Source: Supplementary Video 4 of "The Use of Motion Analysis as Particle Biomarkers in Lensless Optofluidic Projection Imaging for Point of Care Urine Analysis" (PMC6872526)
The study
The authors build a low-cost lensless imager. Urine flows through a PDMS channel (1 mm wide, 80 µm high) clamped onto a CMOS sensor (1.12 µm pixels) under a white LED, and particles are recorded as shadows.

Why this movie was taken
It follows one human red blood cell in an unprocessed, unstained patient urine sample positive for hematuria, pushed through by hand with a syringe. Top: graph of elliptical ratio, (major axis − minor axis)/(major axis + minor axis), against frame number; 0 means a circular outline and larger values a more elongated one. Below, three strips show the same cell: the original grey shadow image, the binary image after background subtraction, and the elliptical mask used for measurement. There are no fluorescent markers. Samples were typically recorded at 25 frames per second, with flow of about 500 µm/s; playback may be slower. No clock or scale bar is visible in the frames checked.

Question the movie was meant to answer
How does the shape of the cell's shadow behave as the cell travels along the channel, and how does this relate to the elliptical ratio?

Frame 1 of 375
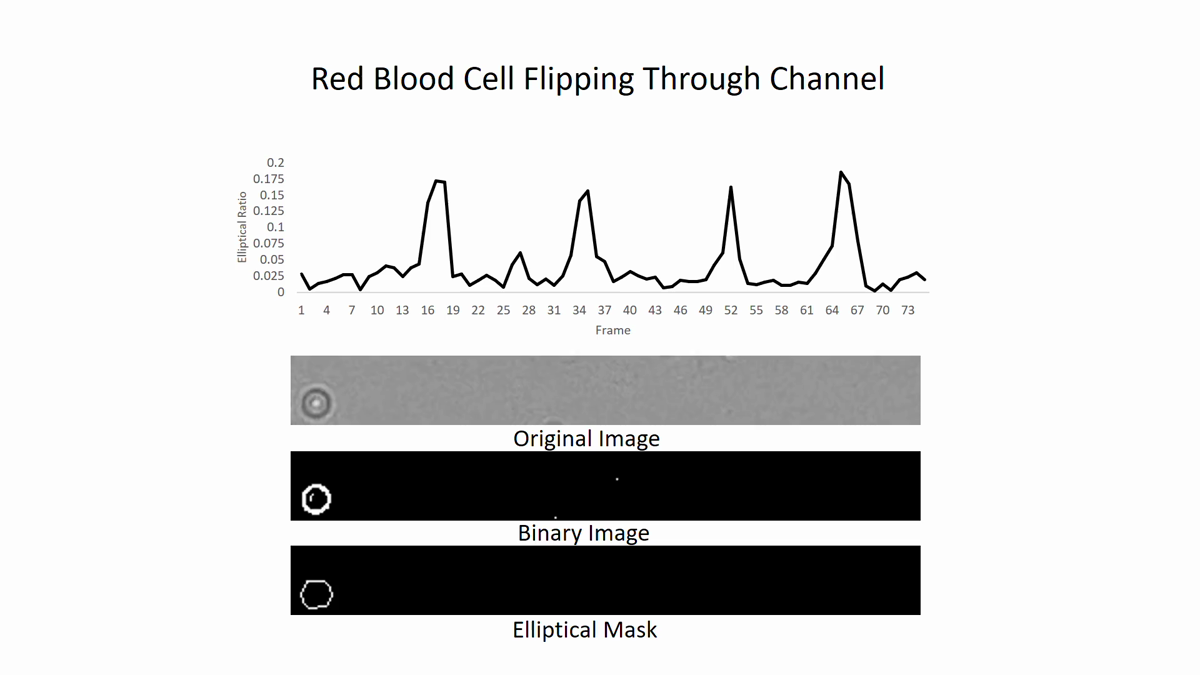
A red blood cell is being carried passively by urine through a shallow channel, and the experiment asks whether its shadow reveals how it turns. A normal human red cell is a biconcave disc about 8 µm across and 2 µm thick. It has no nucleus or motility, only a haemoglobin-filled interior within a membrane braced by a flexible spectrin skeleton. In hematuria such cells leak into urine from the kidney or lower urinary tract, where the fluid's concentration can swell or crenate them.

Flow is slower near the walls, so this shear applies a torque. In other work, red cells in thin, weakly shearing fluid tumble much like stiff discs, lingering face-on to the flow planes and flipping quickly through edge-on. A sphere could turn without changing its outline.

The cell now sits at the start of its path, probably with its broad face toward the sensor: its shadow is concentric, its mask nearly round, and the ratio about 0.03. The bright centre is partly diffraction, so it cannot be read simply as the disc's dimple. The graph, already complete, shows four brief peaks of about 0.16–0.18, roughly 13–18 recorded frames apart, which predict repeated flips; the cell has yet to show one.

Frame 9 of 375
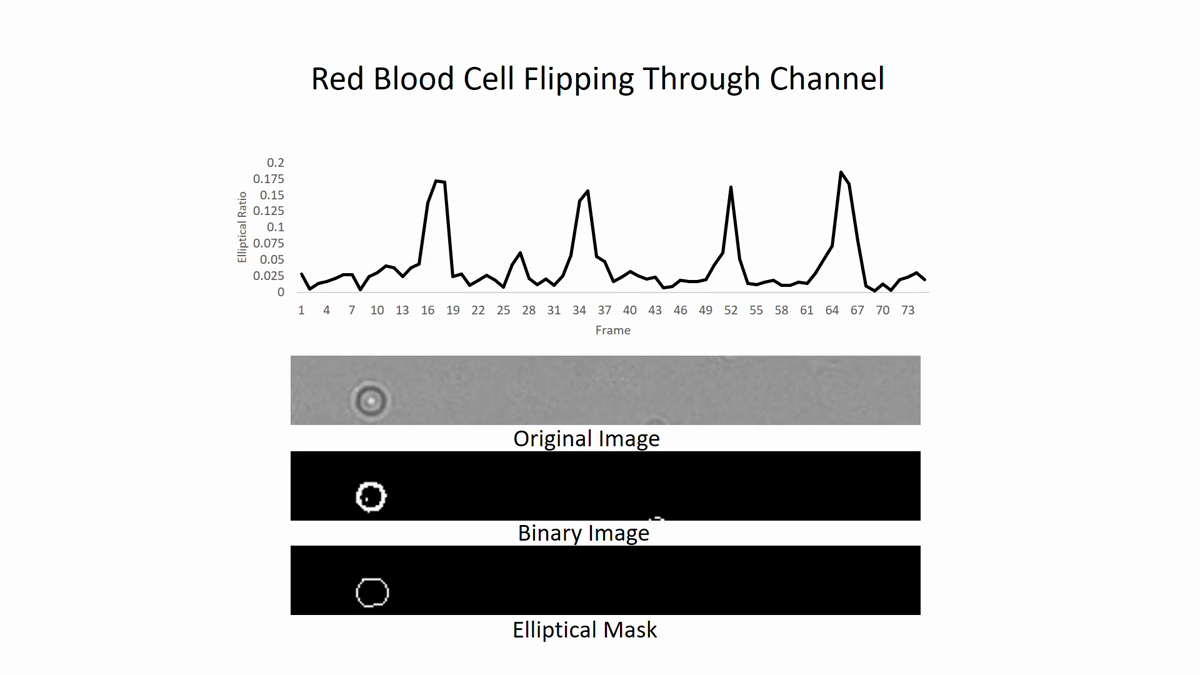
The flow carries the red cell downstream without visibly turning it over. The cell advances a little under two shadow widths in fairly even steps, while its rings stay concentric and its mask stays nearly round. Judged by distance travelled, it is probably near recorded frame 8, where the ratio has stayed at or below about 0.03.

This fits the slow phase of a tumble. With its broad face roughly parallel to the flow layers, a thin disc spans little difference in fluid speed, so the shear turns it only weakly. Inertia is negligible at this scale, so orientation follows local shear rather than momentum.

Round does not mean motionless, though. For an ideal thin disc, 0.03 corresponds to about 20° of tilt, so smaller tilts would be lost in the pixel flicker, and spinning within the disc's own plane would be invisible. A swollen, spherical cell would look the same so far; only the coming peaks can separate the two.

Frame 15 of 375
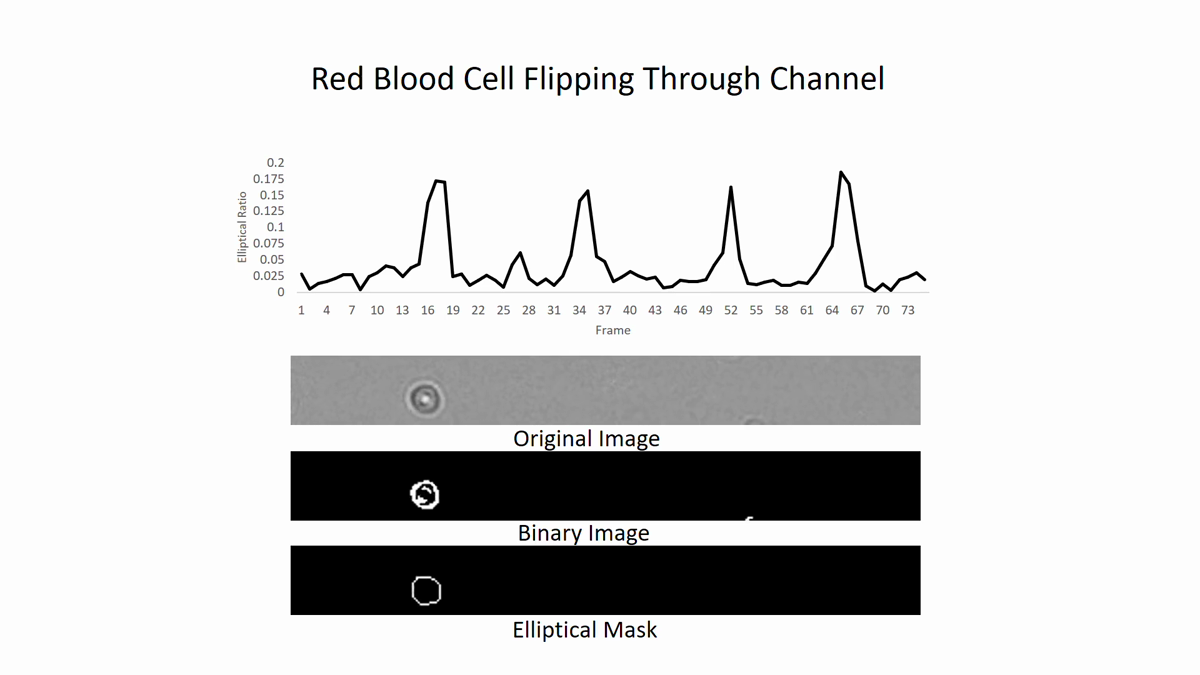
The red cell is probably starting to tip out of its face-on orientation, with its interior pattern changing before its outline does. The rings stay concentric at first; then arcs build up inside the binary ring, and by now the bright centre is lopsided beside a dark patch, while the mask is slightly smaller but still round. A change in height alone should keep the pattern symmetric, so tilt fits better, although slight membrane deformation could contribute.

A particle at the strip's edge gives evidence of the shear: it travels nearly twice as far as the cell. In so wide and shallow a channel, that probably means the cell rides in a slower layer nearer the floor or roof, where the velocity gradient is steeper.

By distance, the cell is near recorded frame 14–15, just before the first peak. My earlier 20° figure is only a minimum, because diffraction blurs the outline and can hide more tilt.

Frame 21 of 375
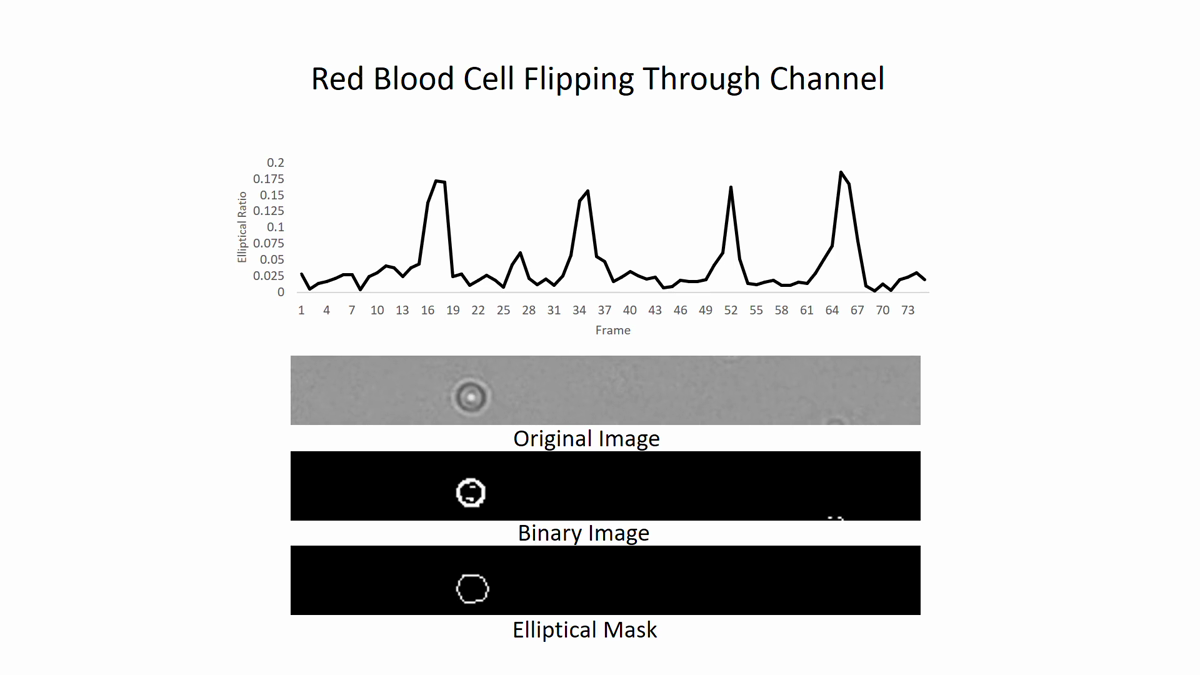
The red cell goes through its first quick flip, as the earlier asymmetry suggested. Its round, ringed shadow becomes oval, shrinks to a compact dark patch, turns oval again and is concentric within about five frames, after a much longer face-on phase. As the disc tips, more of its thickness meets the faster and slower layers, so shear turns it fastest near edge-on. Light then crosses more haemoglobin, which probably helps darken the smaller shadow.

This reversible change makes a sphere unlikely and favours a rigid tumble over lasting deformation. A half turn is inferred, since the two faces look alike, but steady shear should keep the cell turning one way.

The oval lies oblique to the flow, suggesting a wobbling orbit rather than a pure end-over-end flip. The first peak, about 0.17, falls well below the 0.6 expected for an ideal 8 × 2 µm disc edge-on; diffraction, incomplete tilt or swelling could explain this.

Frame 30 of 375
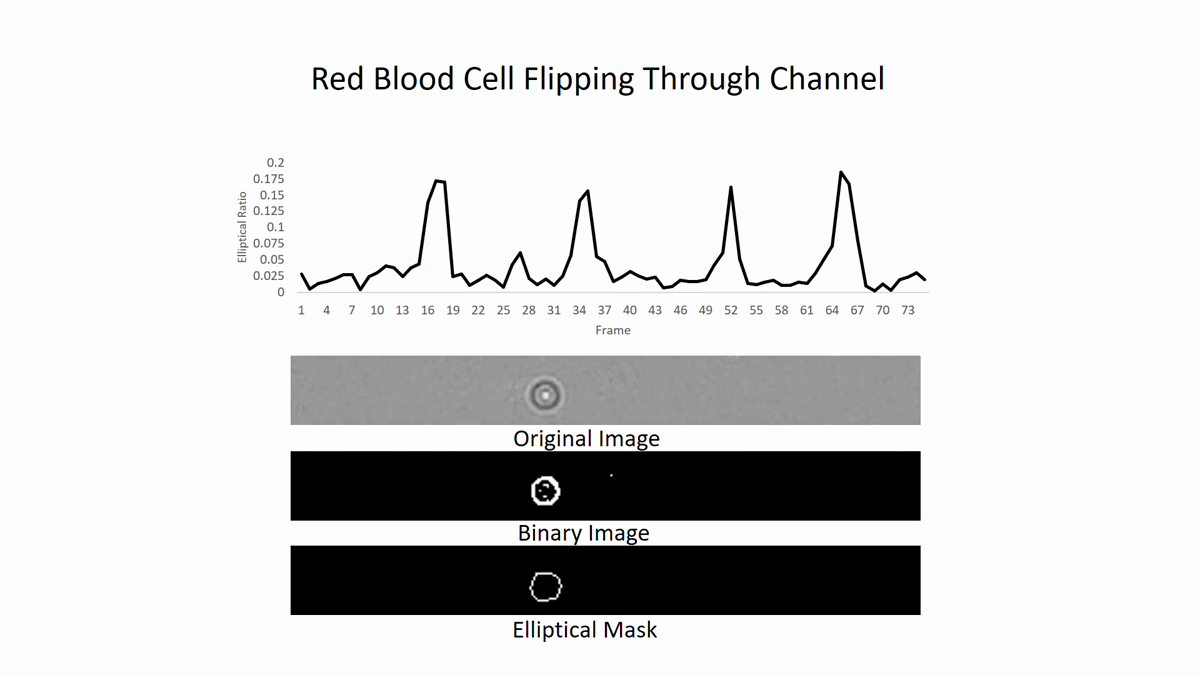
The red cell has settled back into its slow, face-on phase, carried downstream at a steady pace without another flip. Its rings stay concentric throughout, so it recovered its resting outline after the first turn, as a tumbling cell of stable shape should.

The mask does shrink briefly, probably matching the graph's small bump near recorded frame 27 (about 0.06), but this is unlikely to be a tumble. A notch breaks the ring first at its top, then on its upstream side, staying nearly fixed in the channel while the cell moves past. A stationary spot on the sensor or wall would do this, leaving an open ring that is measured badly. Mask size and binary arcs alone were therefore weaker evidence of tilt than I suggested earlier.

If the next large peak is the next half-turn, about 17 recorded frames (0.7 s at 25 frames per second) separate flips. For a rigid disc four times wider than thick, that implies shear near 20 per second, plausible for this channel.

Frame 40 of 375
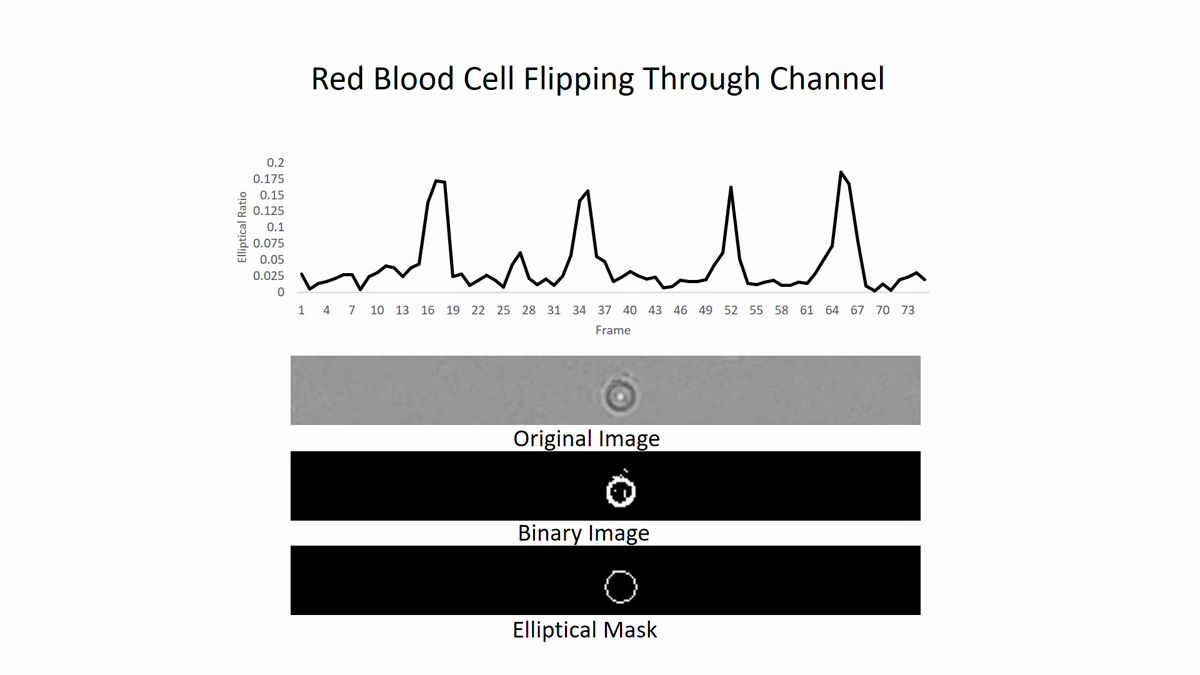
The red cell makes its second quick flip, as the 17-frame interval predicted, so the tumbling is recurrent rather than a single disturbance. Its shadow is still ringed at the start, becomes a compact dark oval near the second peak (about 0.16), and is round again one movie frame later. The bright centre is still uneven then, probably from residual tilt, and becomes nearly concentric by the end.

The oval leans about 45° from the flow, to the opposite side from the first flip's oval, which leaned about 36°. A disc that completes half-turns about a tilted axis should lean in mirrored directions on successive flips, so this favours a true half-turn over rocking out and back.

The oval's long axis stays close to the face-on diameter while the short axis narrows markedly. That is what foreshortening of a tilting disc would give; flow stretching should lengthen the cell. The fitted mask follows the thresholded oval closely here, so the low peak probably comes from the blurred shadow itself or from incomplete tilt.

The cell slows only slightly, by under a tenth, as it flips, so it does not catch on a wall.

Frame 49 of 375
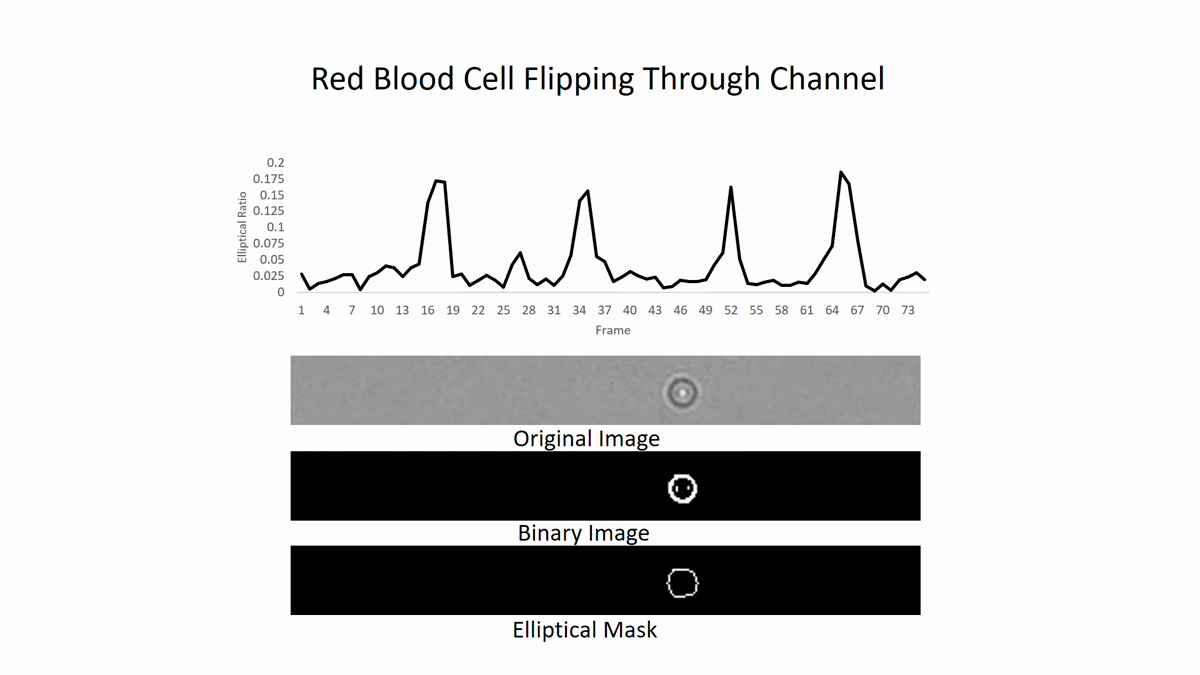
The red cell is back in its slow, face-on phase, waiting for the third flip rather than starting it. After the last trace of lopsidedness fades, its rings stay concentric while it is carried about two shadow widths downstream, at the same steady pace as before.

The long pause itself says something about the cell. A rigid disc four times wider than thick should spend about 84% of each half-turn within 45° of face-on; by the graph, this cell looks round for roughly three-quarters of its cycle. The rough match supports a flattened cell, though blur makes the fraction too uncertain to give a thickness.

The same pattern returns after both flips, so the cell shows no lasting deformation and its two faces look alike at this resolution. Faint paired marks inside the binary ring sit evenly about the centre, so they do not show tilt. By distance, the cell is near recorded frame 48, a few frames before the third peak at about 52.

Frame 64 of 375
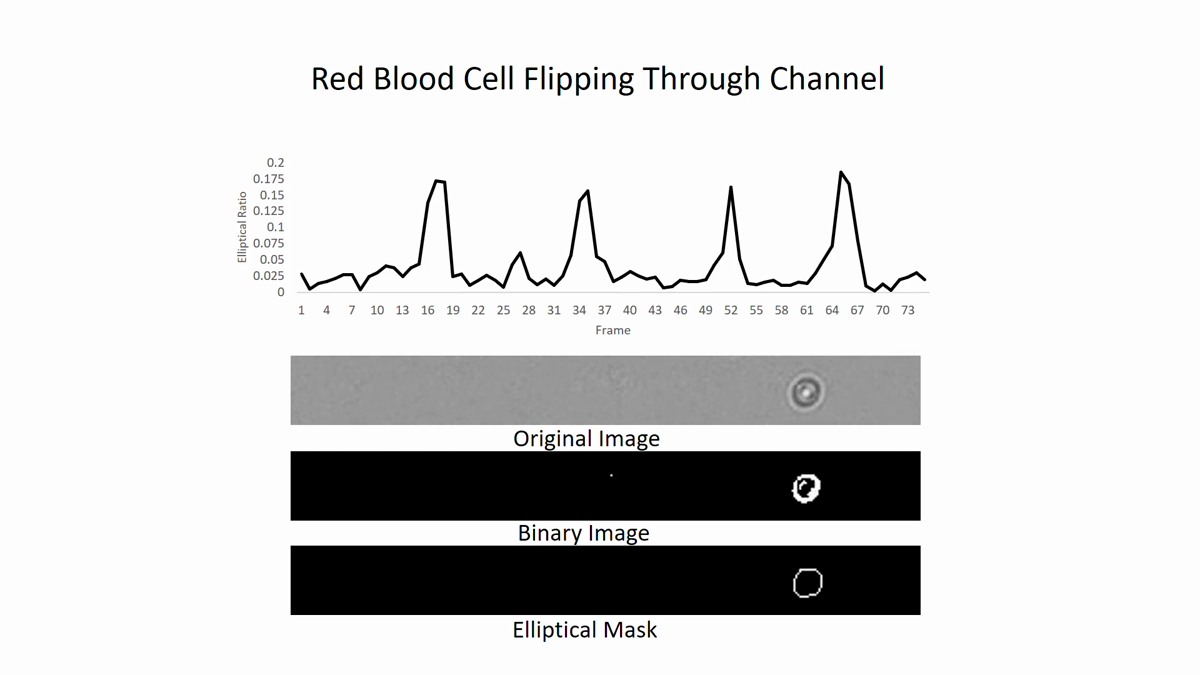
The red cell completes its third quick flip, spends another period face-on and is probably now tipping into its fourth. Its interior turns lopsided, its shadow becomes a small, dark oval three movie frames after the last note, is round two frames later with uneven inner arcs, and is then concentric through most of the interval. Now the ring is uneven and slightly elongated, matching the graph's climb before the peak near frame 65.

The third oval leans the same way as the first, about 70° from the flow, while the second leaned the other way and the cell now begins to elongate that other way again. Such alternation fits a disc making half-turns about a tilted, wobbling axis. Red cells viewed along the flow gradient in thicker fluid show a similar flip-flopping, their axis swinging between opposite angles each time they stand on edge [PMC8767062].

The graph's last interval is about 13 frames, against 17 before. Averaged over a whole cycle the cell's forward speed is unchanged, so a syringe surge is unlikely. A small shift into stronger shear or a change in orbit might shorten the cycle, but neither is established here.

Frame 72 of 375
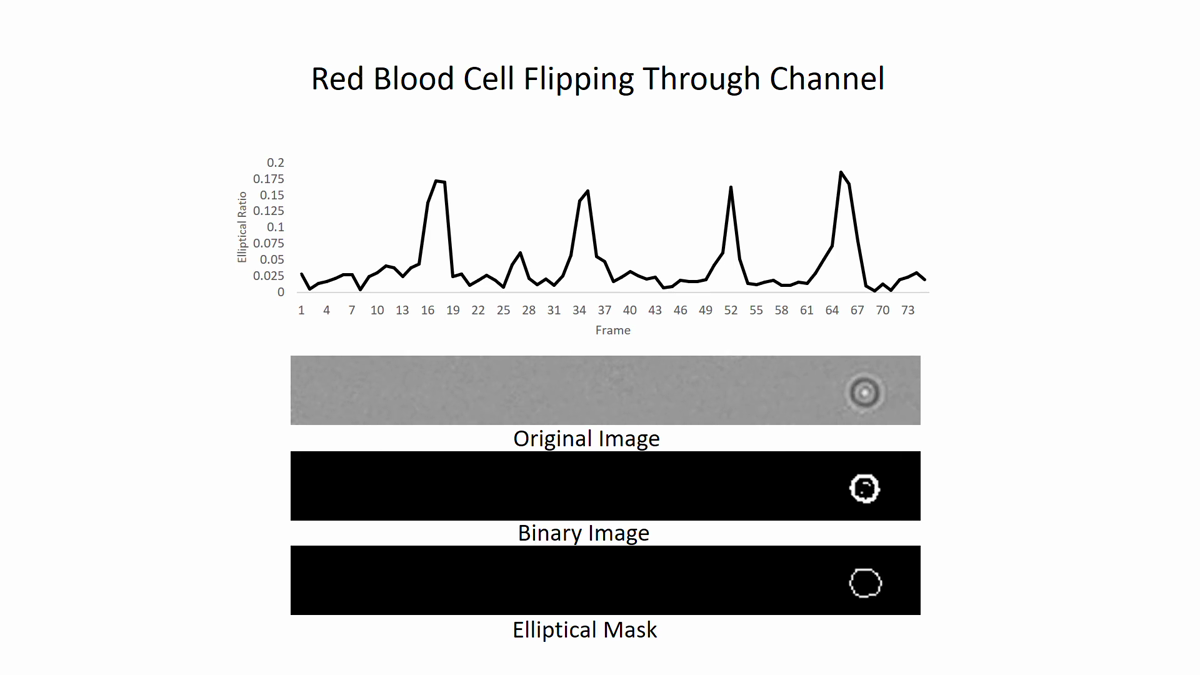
The red cell completes its fourth quick flip and settles face-on again. Its shadow becomes a dark oblique oval one movie frame after the last note, is round but lopsided inside two frames later, and is concentric from then on, so it again recovers its resting shape. The oval leans to the opposite side from the third, continuing the alternation expected of half-turns.

The graph climbs slowly to this peak and then falls steeply, whereas a rigid disc in steady shear should tip and right itself symmetrically. Part of this is probably measurement: as the cell leaves the oval stage its ring is broken and the mask captures only a small, round portion, so the ratio can fall while tilt remains.

The cell slows by roughly a tenth through the flip and speeds up again once face-on, as it did less clearly around earlier flips. A disc near a wall would probably do this, because standing on edge brings its rim closer to the wall. Its speed averaged over the shortened cycle is no lower, which weakens my suggestion of stronger shear: a layer with 30% more shear should also move noticeably slower. A simple change of orbit is unlikely too, since an ideal disc's period is the same in every orbit. Slight asymmetry or brief deformation of the cell could vary the timing, but that is a guess.

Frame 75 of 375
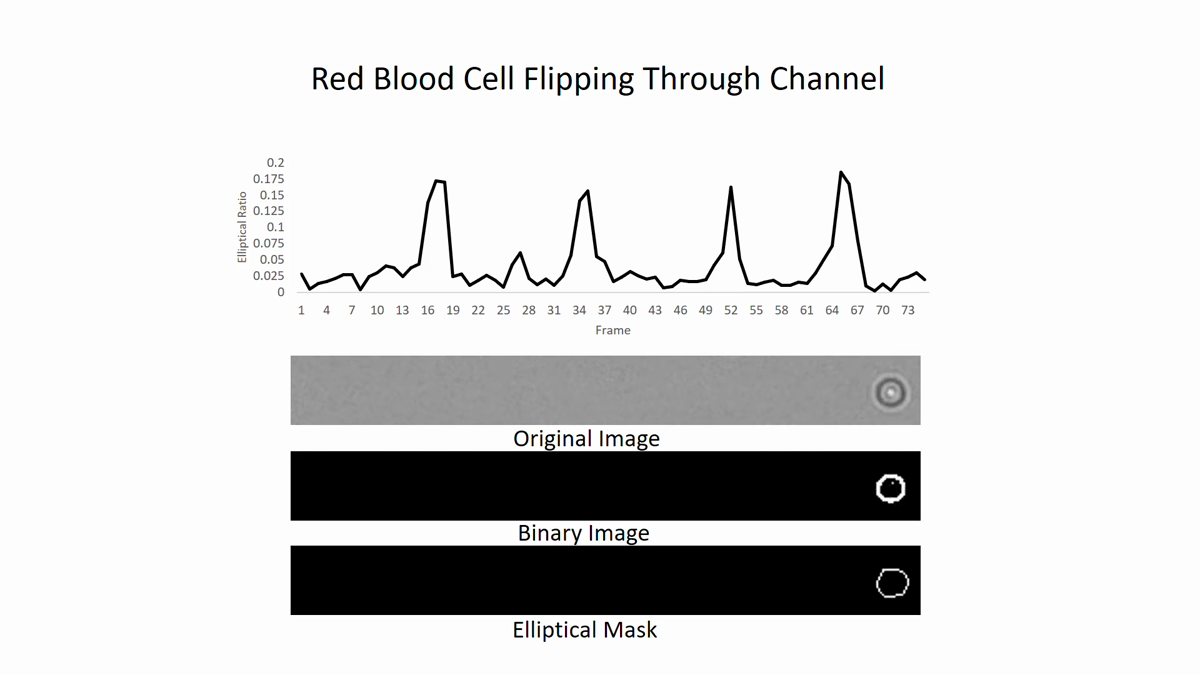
The red cell leaves the recorded stretch still in its slow, face-on phase: its rings stay concentric, its mask nearly round and its forward pace even, and the graph ends near 0.02. This is only about 10 recorded frames after the fourth peak, less than even the shortest interval between flips, so the lack of a fifth flip does not mean that tumbling has stopped.

Over the whole passage, the cell kept recovering the same round outline after brief narrowing, so its elliptical ratio reports mainly orientation rather than lasting change in shape. If each peak is a half-turn, the cell made about one and a half turns between the first and fourth peaks, in roughly 48 frames (1.9 s at 25 frames per second). Each flip spans only a few frames, so a flip can be sampled off its edge-on moment, making peak height a poor measure of thickness. That error is about a frame, too small to explain the shortened last interval.

